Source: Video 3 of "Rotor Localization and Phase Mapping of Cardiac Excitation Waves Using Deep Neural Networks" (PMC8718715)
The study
The authors train neural networks to compute phase maps and find phase singularities (rotational centres of spiral electrical waves) in simulations and in optical recordings of isolated rabbit and pig hearts during ventricular fibrillation.

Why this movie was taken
It compares three networks on rabbit data. The heart surface is stained with the voltage-sensitive dye Di-4-ANEPPS and normalised pixel by pixel; yellow is depolarized tissue, blue is repolarized or refractory. Outside the heart mask, pixels are set to 0 (dark purple). The same recording appears three times: left, model M1 (predicts a phase map, then singularities are calculated from it); middle, M1A (direct prediction, pixel-wise training loss); right, M1B (direct, distance-based loss). White dots appear to be reference ("ground truth") singularities, computed from smoothed phase maps, and red dots network predictions; this colour key is given for another video of the paper. Recordings were made at 500 frames per second; the movie's frame interval, scale and whether Cromakalim was present are not stated.

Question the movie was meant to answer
How do the positions and numbers of singularities marked by each network compare with the reference over time?

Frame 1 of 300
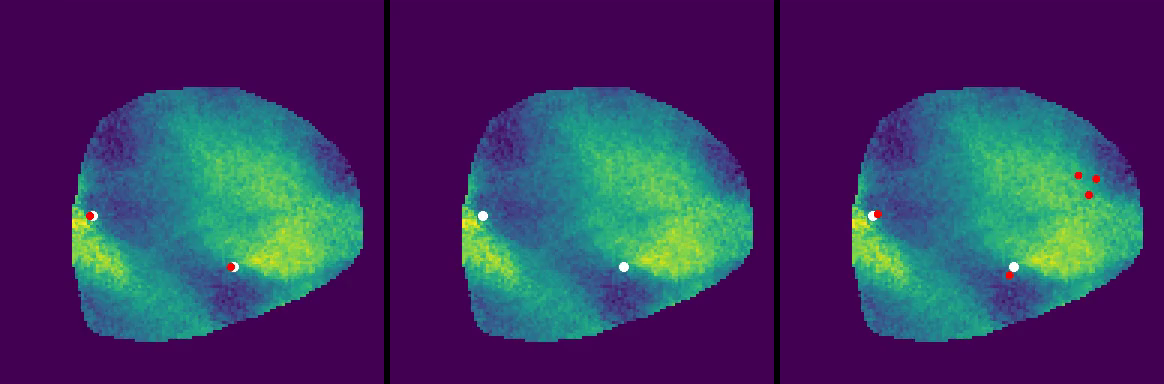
The system is the ventricular surface of an isolated rabbit heart in fibrillation. Ventricular myocytes normally fire in one coordinated sweep: sodium current drives each upstroke, gap junctions pass current to neighbours, and the refractory period stops the wave turning back. In fibrillation, waves break and their free ends can curl into rotors. At a rotor's centre, excited, recovering and resting tissue meet, so phase is undefined: a phase singularity. Di-4-ANEPPS reports relative membrane voltage, since each pixel is normalised separately. The experiment asks how well three networks find these points in the same recording.

Activation is already split: a broad depolarized region and a separate depolarized band near the opposite edge are divided by more repolarized or refractory muscle. The presumed reference marks two singularities, one where the broad region tapers sharply against repolarized tissue, the other beside the band at the edge of the mapped surface, where only part of any circuit would be visible. These sites suit wave tips, but one frame cannot show rotation or its direction. M1 nearly matches both; M1A shows no predictions; M1B marks points near both, plus three on the far flank of the depolarized region, perhaps false detections along a noisy wave boundary.

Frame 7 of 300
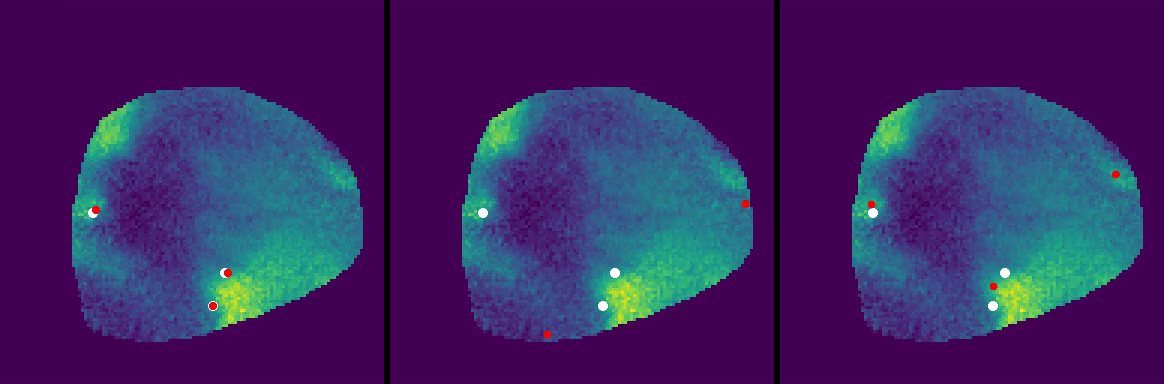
The wave is pivoting around the central singularity. Myocytes in the repolarized pocket beside it have recovered enough to fire, so the front sweeps through the pocket to the nearby mapped edge, turning clockwise in this view, while the older part of the broad region repolarizes. This is part of a turn, not yet a full rotor cycle.

The front then slows beside muscle the earlier band had just excited, probably because sodium channels there are still recovering. A second reference singularity appears at that edge and moves inward, shortening the front between the pair. The front's direction implies opposite rotations, so they could annihilate if they meet.

Beyond the edge singularity, a new patch depolarizes as the old band fades. Re-entry partly outside the view could explain this, as could breakthrough from deeper muscle.

M1 follows all three singularities. M1A misses them and marks edges instead; M1B puts one point between the pair and keeps one unmatched.

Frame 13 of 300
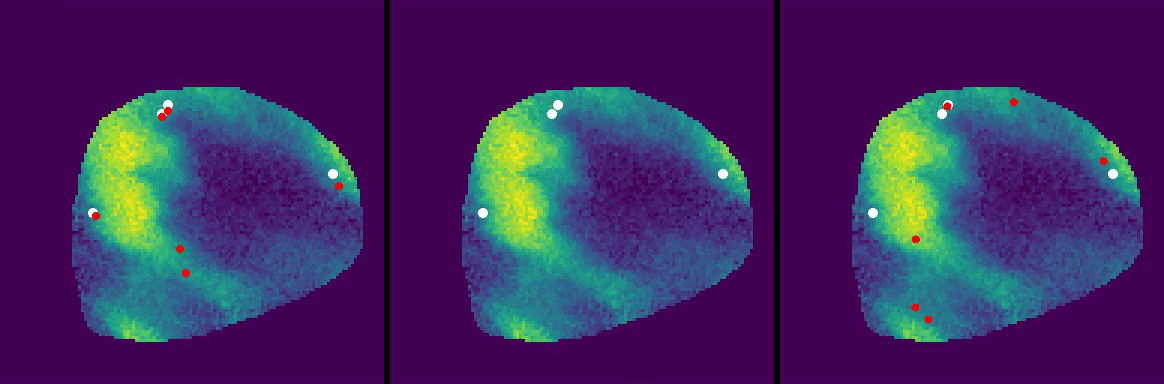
The pivoting wave now squeezes back through the narrow gap between the two central singularities. They close in on each other over several frames and the reference loses both between frames 11 and 12, supporting the opposite rotations inferred earlier. A weakened front still crosses the gap: its peak signal falls by about a third midway, then strengthens again where it meets excitation from the flank. The loss therefore need not be an annihilation that ends the circuit. Partly recovered myocytes probably carry the wave slowly through, where phase is hard to resolve, and M1 keeps two points there.

Meanwhile the patch near the opposite edge expands with a smaller wave beside it, re-exciting recovered myocytes and joining the crossing front as one depolarized band, while most of the old broad region repolarizes and a separate patch fires at the lower edge. The edge singularity persists, with excitation spreading around its inner side, perhaps re-entry partly outside the view.

New reference singularities appear at the far edge and as a close pair beside the expanding patch, so fibrillation is breaking waves at several sites.

M1 tracks the approach and marks both new sites before the reference, whose smoothing could affect timing. M1A misses most; M1B marks the converging pair as one.

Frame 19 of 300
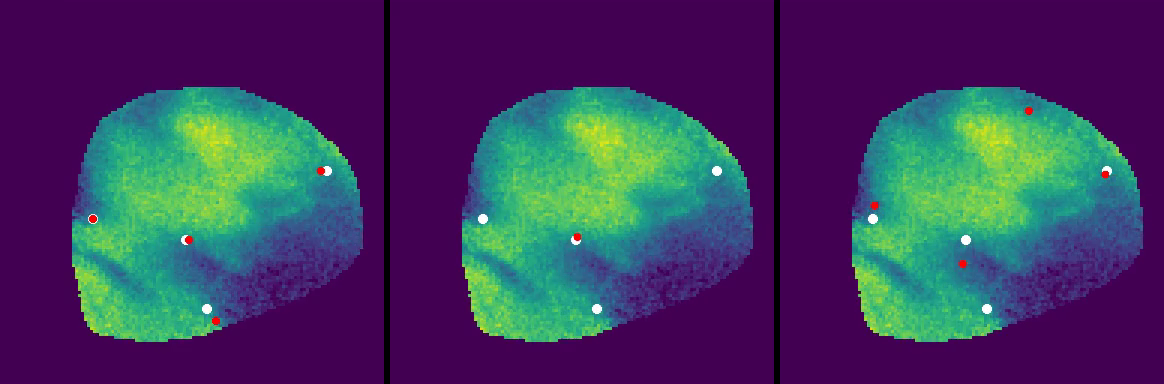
The wave on the flank is sweeping into the large repolarized region, whose myocytes have recovered enough to fire, while muscle behind the front begins to repolarize. A second depolarized area spreads inward from the adjacent edge and fuses with it. The close pair of reference singularities between them converges and disappears, consistent with annihilation. A third wave, begun as the patch on the lower edge, fills the lower-left muscle and nearly closes on the main wave.

The central reference pair returns at frame 15, close to where it was lost only three frames earlier, and M1 held two points there throughout. The same circuit therefore probably survived the slow passage through the gap, although a fresh wavebreak at the same place would look similar. The two points now separate, one staying near the centre while the other drifts toward the edge. Between them lies muscle the fading band recently activated; it is probably still refractory, so the front stalls there while flanking fronts advance. These ends could curl as counter-rotating rotors, but no full turn is seen yet.

M1 follows both points as they part. M1B places one point between the pair; M1A finds only the central member, intermittently.

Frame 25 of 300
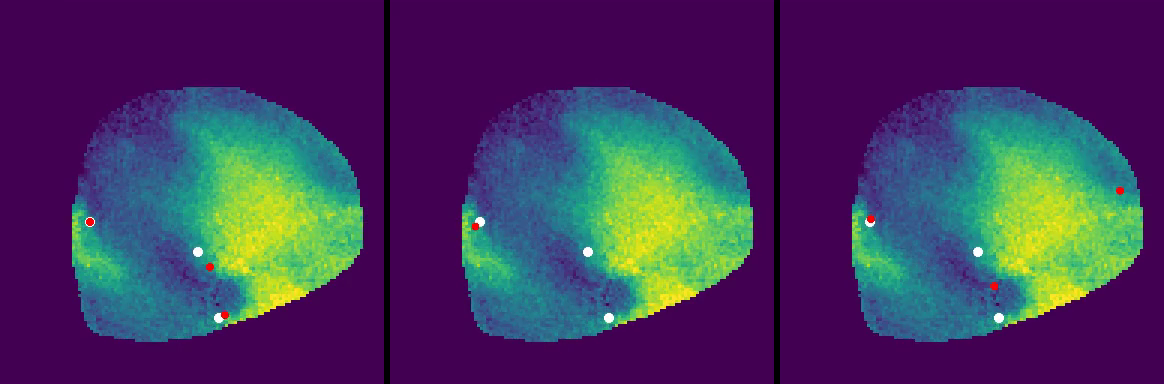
The wave is bending around the central singularity, clockwise in this view, and is now entering the pocket between the two persisting reference points. The muscle above that point repolarizes while the flank beside it depolarizes, roughly a half-turn. The front's lower tip hardly advances at first. Excitation instead reaches the nearby edge and spreads along it, enclosing a strip of weakly depolarized muscle that fires last. The edge wave may be the same front going round slow tissue, or excitation arriving from outside the view or from deeper layers.

This delay probably lets sodium channels in the pocket recover, so myocytes that blocked the front earlier can now carry it back: the condition for re-entry.

On the far flank, a second reference point appears beside the existing one, then both vanish as the wave reaches the edge, suggesting annihilation.

M1 follows the surviving points, with brief misses. M1A loses the central one. M1B again places one point between the pair and keeps a false one on the far flank.

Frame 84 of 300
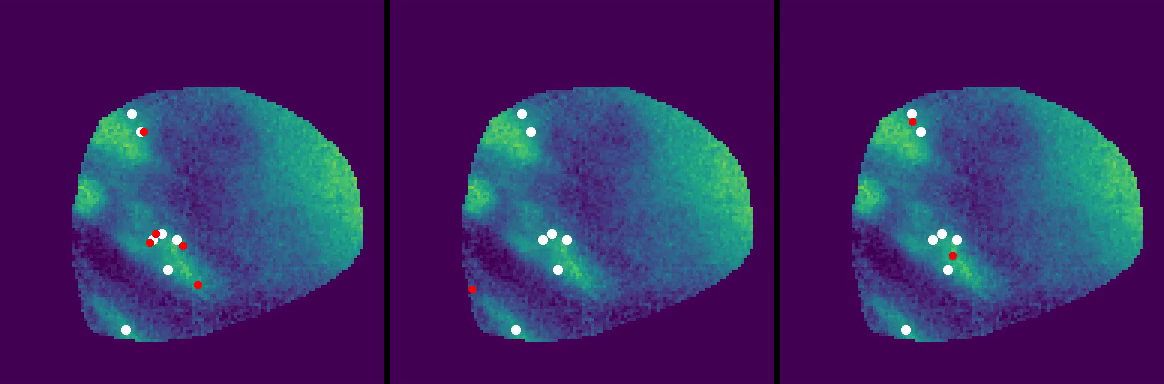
The two central singularities now anchor what looks like figure-of-eight re-entry, and have done so for about two cycles. The reference loses both for five frames (29–33) as the pocket fires, then regains them at the same site and keeps them almost without a break. In each cycle a wave from the flank splits around the refractory muscle between them: its upper arm turns clockwise while its lower arm runs along the nearby edge, counterclockwise. The arms join beyond the pocket, which fires last as a narrow strip and conducts back toward the flank. The repetition supports slow passage around and through poorly recovered tissue as the cause of the delay seen near frame 25.

The return path now looks fragile. The strip dims, and the reference there changes from two points to four, probably because partly recovered myocytes supply too little current and the front breaks; weak, noisy signal could also scramble the phase. Separate patches also depolarize on the flank ahead of the strip, so excitation from outside the view or deeper muscle may contribute.

M1 usually follows the pair but misplaces points during this breakup; M1A mostly misses them; M1B repeatedly merges each pair into one point.

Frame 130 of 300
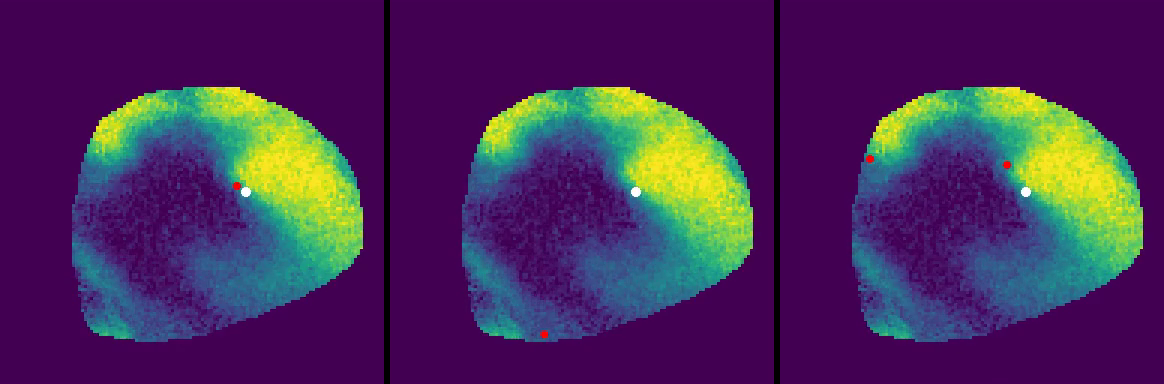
A single counterclockwise rotor now organises the mapped muscle: over roughly 24 frames its front sweeps once around a singularity on the inner side of the right flank, which shifts but survives the whole turn. This is the clearest full re-entrant cycle so far.

The rotor takes over as the figure of eight fails. Around frames 92–97 a singularity drifts inward from the upper-left flank across the upper muscle, while the two old cores converge beside the strip and vanish together, consistent with mutual annihilation; the newcomer becomes the rotor's core. The rotor presumably persists because each sector repolarizes before the front returns, leaving excitable myocytes ahead of it.

During this turn the old strip still fires weakly and briefly carries a pair again. A weaker wave from the lower-left edge joins the main front, and the reference falls from four points to one, consistent with mutual annihilation and exit through the edge. Patches along the upper edge fire just ahead of the main front, as they did one cycle earlier, probably from re-entry outside the view or breakthrough from deeper layers.

M1 follows the rotor closely; M1A finds it only briefly and now marks the edge; M1B stays near it but offset, with false points on the left.

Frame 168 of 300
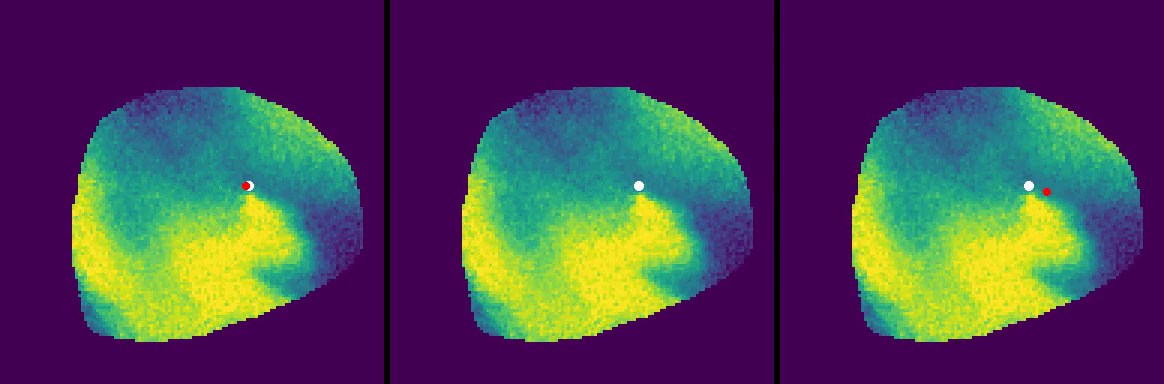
The same counterclockwise rotor still drives the mapped muscle, about one and a half turns after the last note. Its front climbs the right flank, crosses the upper surface, descends on the left and now sweeps back along the lower muscle. The core meanders rather than staying fixed: its singularity swings toward the right edge as the front starts up that flank, then drifts back inward, probably following changing recovery of the muscle around it.

The upper-edge patch again fires ahead of the main front and merges with it. This recurrence suggests a repeated hidden path or breakthrough locked to the rotor. At the lower left, reference singularities come and go, and a small patch fires but fades without spreading, probably blocked by still-refractory neighbours. The front now has a notch near the lower right edge, suggesting locally delayed conduction.

M1 tracks the rotor well but briefly keeps points at the lower left after the reference loses them. M1A catches it only intermittently; M1B stays nearby, with occasional extra points.

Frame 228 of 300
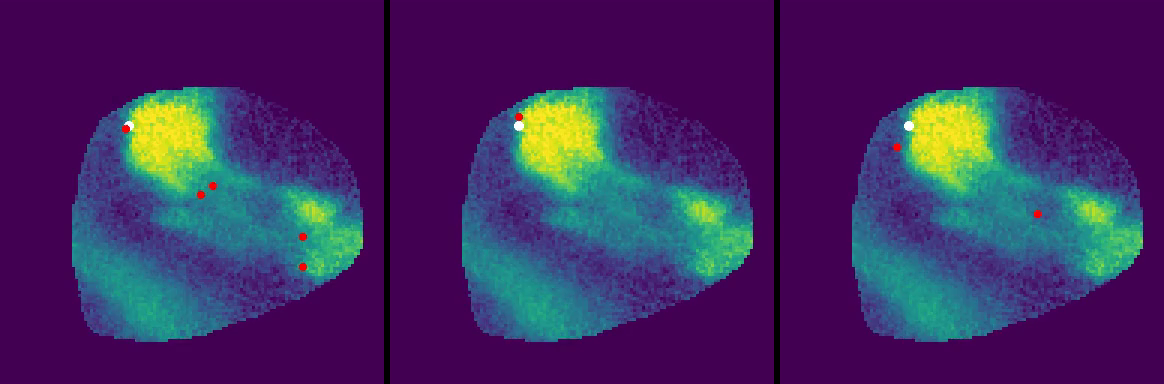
The counterclockwise rotor makes about one more turn, then loses the mapped muscle. Near frame 186 its upper-right front stalls while a wave from the upper edge descends on the left; three reference points line that border, and the one that survives lies well to the left. The front still sweeps the lower muscle and re-fires the right flank by about frame 200. A new wave from the upper-left edge then invades, the reference climbs to seven points near frame 208, and they cancel to none at 216–217 as the left-hand wave merges with lower-edge depolarization.

Excitation returns at once. A small island depolarizes centrally and lengthens into a weak oblique strip toward the right edge. An upper-left edge patch starts while muscle between it and the strip is still repolarized, so the strip probably did not trigger it; the two join later, and depolarization strengthens at both ends.

The island arises at the border of the fading upper-right wave, so slow conduction could feed it. Breakthrough is also possible: in simulated rabbit fibrillation, much re-entry is hidden within the wall (PMC4637469).

M1 keeps two points at the island through the reference's brief gap, but now adds four extras. M1A finds only the edge point; M1B offsets it and adds one on the strip.

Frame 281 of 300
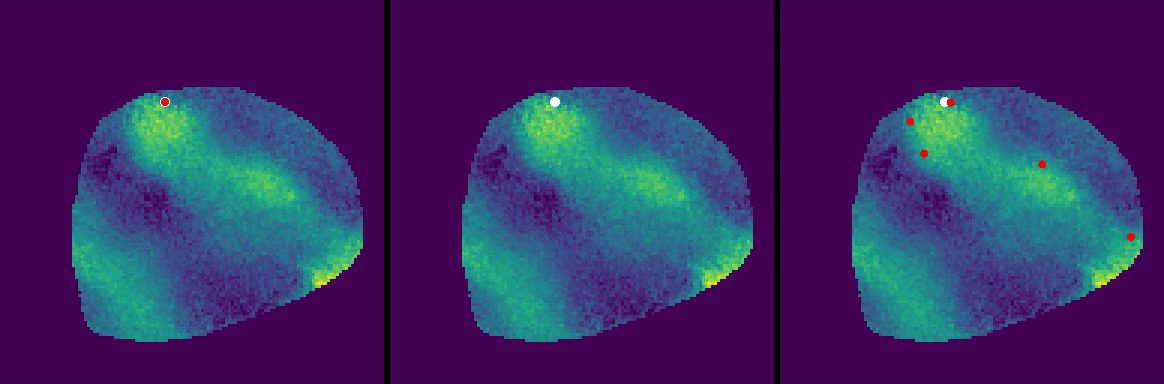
The mapped muscle again resembles figure-of-eight re-entry, now over about two cycles. In the latest one, a patch on the upper-left flank and another at the lower-right edge join into one wave across the lower muscle. Its middle turns upward between two reference singularities: counterclockwise around the left one, while clockwise around the right one excitation passes down the right edge, which re-fires about 20 frames after the lower-right patch began.

The upward front stalls at the border of upper-right muscle that has just fired, presumably still refractory, and now fades there. From frame 272 a third reference point runs along that border from the right edge to the upper edge in under ten frames, marking the end of the blocked front rather than a rotor. Both cores then vanish, so this border point is the single reference left.

An equally faint band one cycle earlier gave way to strong upper-right firing that spread along its border from the upper left, so this delay may let that muscle recover. This favours slow conduction there over deep breakthrough, though deeper paths remain possible.

M1 follows both cores and marks the border before the reference does; M1A mostly misses them; M1B tracks the right core better than the left and now adds four extras.

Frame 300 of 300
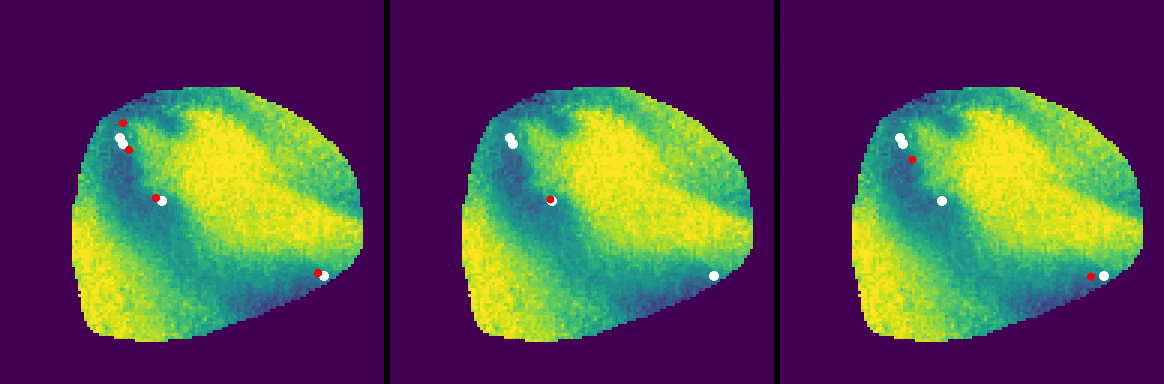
The muscle fires another fibrillatory cycle, so ventricular fibrillation continues to the end of the movie. With no reference singularity marked, an island on the left flank and a patch at the lower edge depolarize as the previous wave fades, then fuse into one band. Each starts near recently excited muscle, so slow conduction could feed them, as could deep breakthrough.

The band spreads both ways through recovered muscle. Its upper front meets a wave spreading inward from the upper-right edge, and they fuse, presumably with refractory muscle behind each. The front sweeps counterclockwise around the central singularity and clockwise around the right-edge one, again like figure-of-eight re-entry, but the movie ends before a full turn.

The upper-right edge starts firing at its lower end, beside right-edge muscle activated late in the previous sweep, while the faint central band is still fading. Firing then climbs the edge over about six frames, and a second patch spreads from the upper edge. This time, conduction along the right edge fits better than conduction from the faint band, which has faded before most of that edge fires; a path outside the view could look the same.

M1 ends with points near all four references; M1A finds only the central one. M1B approaches the right-edge point, with another offset on the left.

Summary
Ventricular myocytes on this rabbit heart pass excitation to their neighbours. During fibrillation, fronts break against muscle that is probably still refractory, and their free ends can curl into rotors. A wave pivots around a central singularity by frame 7. Its singularity pair closes up and drops out for three frames (12–14) as a weakened front crosses the gap, then returns at nearly the same place. From frame 34 to 96 that pair anchors re-entry resembling a figure of eight, with a return strip that is weakly excited and fragments near frame 84.

Around frame 97 the pair vanishes, and a singularity that drifted in from the upper-left flank becomes the core of one meandering counterclockwise rotor. It organises the surface for about four turns, then breaks up near frame 208; no reference singularity remains at frames 216–217. A weak central strip and edge patches re-excite the muscle, and figure-of-eight-like patterns return from about frame 230 to the end. Fibrillation never stops.

At the kymograph site, depolarization recurs every 24–33 frames over most of the line, with extra beats at its lower end; across the heart the median interval is 25 frames. Fibrillation thus kept a fairly steady local rhythm while its spatial organisation changed. Circuits outside the view or in deeper muscle may contribute.

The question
The ranking of the networks is clear for this recording. Counting a mark as correct within about 6% of the mapped width of a reference point, M1 finds about 80% of reference singularities and about 78% of its own marks are matched. M1B finds just under half, and about 59% of its marks are unmatched. M1A finds about 14% and marks nothing in nearly half the frames. M1 and M1B both average close to the reference number (2.7 and 2.9 against 2.6), but only M1's number follows the reference over time (correlation about 0.7, against 0.2 for M1B and 0.1 for M1A). So M1B's count is right on average for the wrong reasons: it merges pairs (frame 84) and adds false points (frame 1). M1 falters where conduction is weak or broken: 5 against 7 at frame 84, and 5 against 1 at frame 228. The reference comes from smoothed phase maps, so disagreement is not always network error: M1 kept the central pair during its three-frame dropout. One recording gives no general accuracy.

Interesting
First, conduction through the kymograph site reverses, then reverts. The upper muscle fires up to 5 frames first around frames 14–44; the lower muscle leads by 3–7 frames from about 69 to 157; the two are nearly together around frames 181–208, and the upper leads again by about 5 at the end. The reversal begins during the figure of eight, before the rotor forms, so the rotor alone cannot explain it. I am confident of the reversal, less of the cause. Activation-time maps with local cycle lengths would test it.

Second, patches at the upper edge repeatedly fire ahead of the rotor front (frames 104–180), and near frame 222 an upper-left edge patch starts before the central strip reaches it. These could be breakthrough, re-entry beyond the view or slow surface conduction; confidence is low. In simulated rabbit fibrillation, surface patterns hide much re-entry within the wall (PMC4637469). Panoramic mapping with transmural electrodes could separate these.

Third, singularities multiply or drop out where fronts are weak or blocked: on faint strips (frames 12–14, 29–33, 84) and along a blocked border (frames 272–281), where one point slides without a rotor. In other phase maps, including rat ventricular fibrillation, conventional detection turns conduction-block lines into spurious rotation points (PMC13705599). Partly recovered sodium channels could cause the block here, but normalisation, noise or deep signal could mimic it; confidence is moderate to low. Microelectrode recordings in such strips, and reference recalculation with different smoothing, would help.

